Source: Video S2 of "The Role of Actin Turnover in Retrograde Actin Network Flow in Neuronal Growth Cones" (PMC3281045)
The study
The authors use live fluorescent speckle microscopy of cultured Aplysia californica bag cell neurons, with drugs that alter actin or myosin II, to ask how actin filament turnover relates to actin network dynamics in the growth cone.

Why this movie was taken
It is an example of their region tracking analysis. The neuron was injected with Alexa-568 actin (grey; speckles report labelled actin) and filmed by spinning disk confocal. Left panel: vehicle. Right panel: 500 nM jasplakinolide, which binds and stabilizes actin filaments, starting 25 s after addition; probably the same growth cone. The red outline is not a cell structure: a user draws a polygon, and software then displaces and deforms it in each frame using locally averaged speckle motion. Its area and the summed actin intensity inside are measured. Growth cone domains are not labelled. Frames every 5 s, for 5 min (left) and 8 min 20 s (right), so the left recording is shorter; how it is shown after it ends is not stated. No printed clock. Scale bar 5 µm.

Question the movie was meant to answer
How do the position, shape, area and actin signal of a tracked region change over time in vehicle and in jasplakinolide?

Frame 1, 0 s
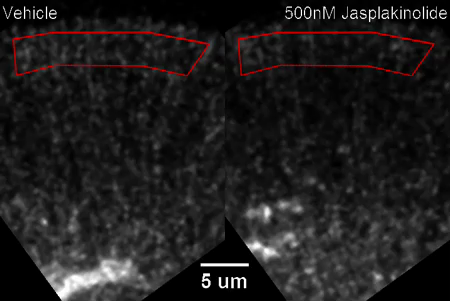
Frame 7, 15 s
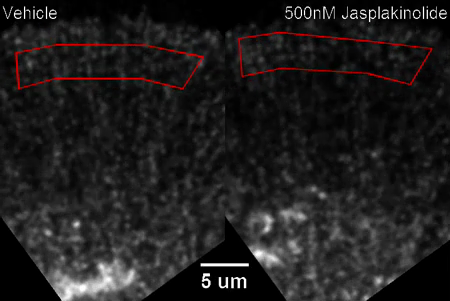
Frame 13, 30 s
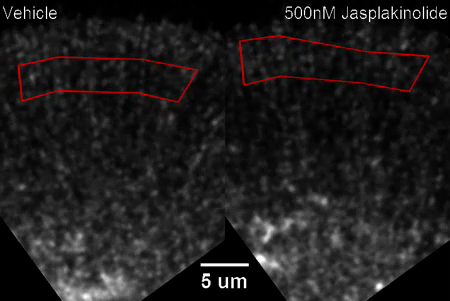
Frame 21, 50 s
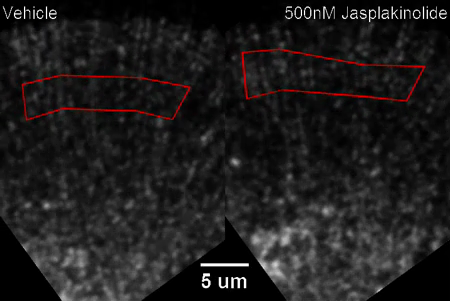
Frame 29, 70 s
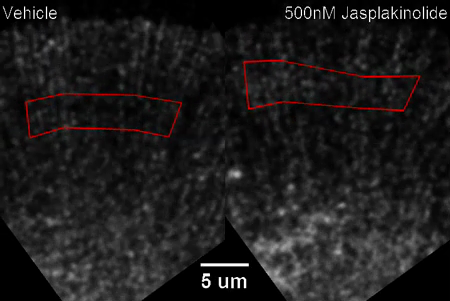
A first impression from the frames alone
The weaker narrowing in jasplakinolide is one-sided: only the slower flank stops converging. My summary treated the smaller narrowing in drug as a stiffer network resisting convergence. Rough corner positions from the contact sheets say otherwise. On the faster flank the front corner moves inward about as far in both panels (roughly 5 µm). On the slower flank it moves inward about 5.5 µm in vehicle but only about 3 µm in drug, and its rear corner hardly moves inward in drug (under 1 µm, against about 3 µm in vehicle). After about 290 s the slower corner in drug even drifts slightly outward. A uniformly stiffer network should resist on both sides, so inference favours a sideways shift of the convergence axis toward the slower flank. Possible causes are uneven myosin pull, uneven adhesion, or a slow flank still filled with network.

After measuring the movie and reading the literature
Stabilising actin makes inward flow slide sideways
In two recordings of nerve growth cones given a drug that blocks actin turnover, the inward squeeze of the actin network weakened and the line toward which it converges drifted sideways by several micrometres, although in one of the two this was seen only in the deeper part of the network.

No test of cause was possible, and stage drift in the main movie could be tested directly only after 350 s, with noisy puncta.

In a growth cone, actin flows rearward while its flanks converge, so a tracked patch narrows. The first reader proposed that jasplakinolide abolishes this on the slower flank only, meaning the convergence axis shifts.

The corner distances are right: vehicle at 300 s against drug at 500 s, the fast front corner moves inward 5.1 against 4.9 um, the slow front corner 5.4 against 3.1, the slow rear corner 3.0 against 0.8, with late outward drift. But the durations differ. At 180 s the fast front corner kept only 33% of its vehicle inward travel and the slow one 59%. At equal rearward travel of 9-17 um both front corners kept 63-76%; only the rear corners are one-sided. The rear slow corner also plateaus in vehicle.

I therefore measured speckle flow with the outline masked. In the front band, direction straightened by about half on both flanks and the zero line of lateral flow stayed at 10.3-10.7 um. In the rear band the left kept 77-80% of its lateral speed while the right fell from -0.96 um/min to zero and slightly reversed; the zero line moved from 13.5-14.0 um to 14.5, 17.5, 19.2 and 20.0 um. The fixed front axis argues against uniform drift.

Video S1 repeats an axis shift, to the other side: front-band axis 28.6 and 29.4 um in vehicle, then 25.7 and 18.9 um. Left slope falls from 0.42 to about zero while right slope holds at 0.43. Debris shows little drift. The flank that stops is slightly the faster, so flank speed does not choose the side. That makes 2 of 2 jasplakinolide-alone recordings, not proven to be different cones.

Video S3 (blebbistatin, then with jasplakinolide) shows a small shift: front 29.3-31.8 to 33.4 and back to about 30 um, near its own variation; rear 30.2 to 33.5 and then 32.7 um, persistent. This does not establish a myosin cause.

The paper reports loss of convergence as area. Fig. 4B maps this cone with a fast left and slow right, undescribed; Fig. 4C shows the tilted patch. The nearest idea elsewhere is boundary attachment displacing contraction centres in droplets (PMC7173961).

Verdict: observation partly confirmed. The axis shift holds proximally in this movie; 'only the slower flank' is wrong near the edge. Uneven pull, uneven adhesion, one-sided retraction and a blocked flank remain open.

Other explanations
(a) Outline/tracker error (vertex averaging, boxes 33-75 px). For: neighbouring vertices can share vectors. Against: flow measured with the outline masked gives the same rear-right loss. 5%.
(b) Unequal-time comparison (300 s vs 500 s). For: explains the 'spared' fast front corner (33% at equal time). Against: does not explain the rear band at fixed position. As the whole story 10%.
(c) Stage drift. For: S2 untested before 350 s. Against: S2 front axis fixed in the same frames; S1 debris moves <=1 px per 100 s (correlation 0.79-0.96). 5%.
(d) Slow flank locally blocked by dense network or the central domain. For: rear-right is slow in S2 and Fig. 4B, and vehicle rear-right also plateaus. Against: in S1 the flank that stops is the slightly faster one (2.15 vs 1.89 um/min). 20%.
(e) Whole-network sideways translation, or one-sided retraction/detachment of the actin edge. For: actin leaves the left edge first in S2; explains S1 late. Against: not separable here from the best explanation. 25%.
(f) Uniformly stiffer network only. Fits the S2 front band; fails for the S2 rear band and S1.

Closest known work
PMC3281045 (source; text and figures opened): same movie and drug; reports reduced convergence as area and plots an asymmetric speed map. Left as new: flank-resolved lateral flow and the axis shift. PMC7173961 (eLife 2020, opened by keyword): nearest idea elsewhere; in contracting actomyosin droplets the contraction centre becomes polar through attachment to the boundary, and turnover can break such links. Same: off-centre convergence from asymmetric anchorage. Differs: droplets, not a growth cone; no jasplakinolide axis shift in the passages read. PMC5757993 (search opening only, not opened): model in which turnover tunes cortical flow. PMC5299216 (search opening only, not opened): jasplakinolide slows bead retrograde movement in 3T3 lamellipodia.

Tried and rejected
First polygon fits and corner finders failed or gave outliers from broken outlines; only the cleaned corners of a check are used. 'Only the slower flank stops': rejected for the S2 front band and as a rule (S1). Endpoint-only comparison rejected as unequal in time. Weakening gradient alone rejected as the full cause in the S2 rear band. My earlier reading that blebbistatin mostly reverses the shift is withdrawn: true of the S3 front band (33.4 -> 30.3 um) but not the rear band (33.5 -> 32.7 um, against 30.2 in blebbistatin). S1 front band at 750-985 s gives no usable zero line because actin has left it. S2 edge puncta on the right half register poorly (one 18 px mismatch) and were not relied on. S1 shifted about 2 px around media exchange, mostly before 425 s.

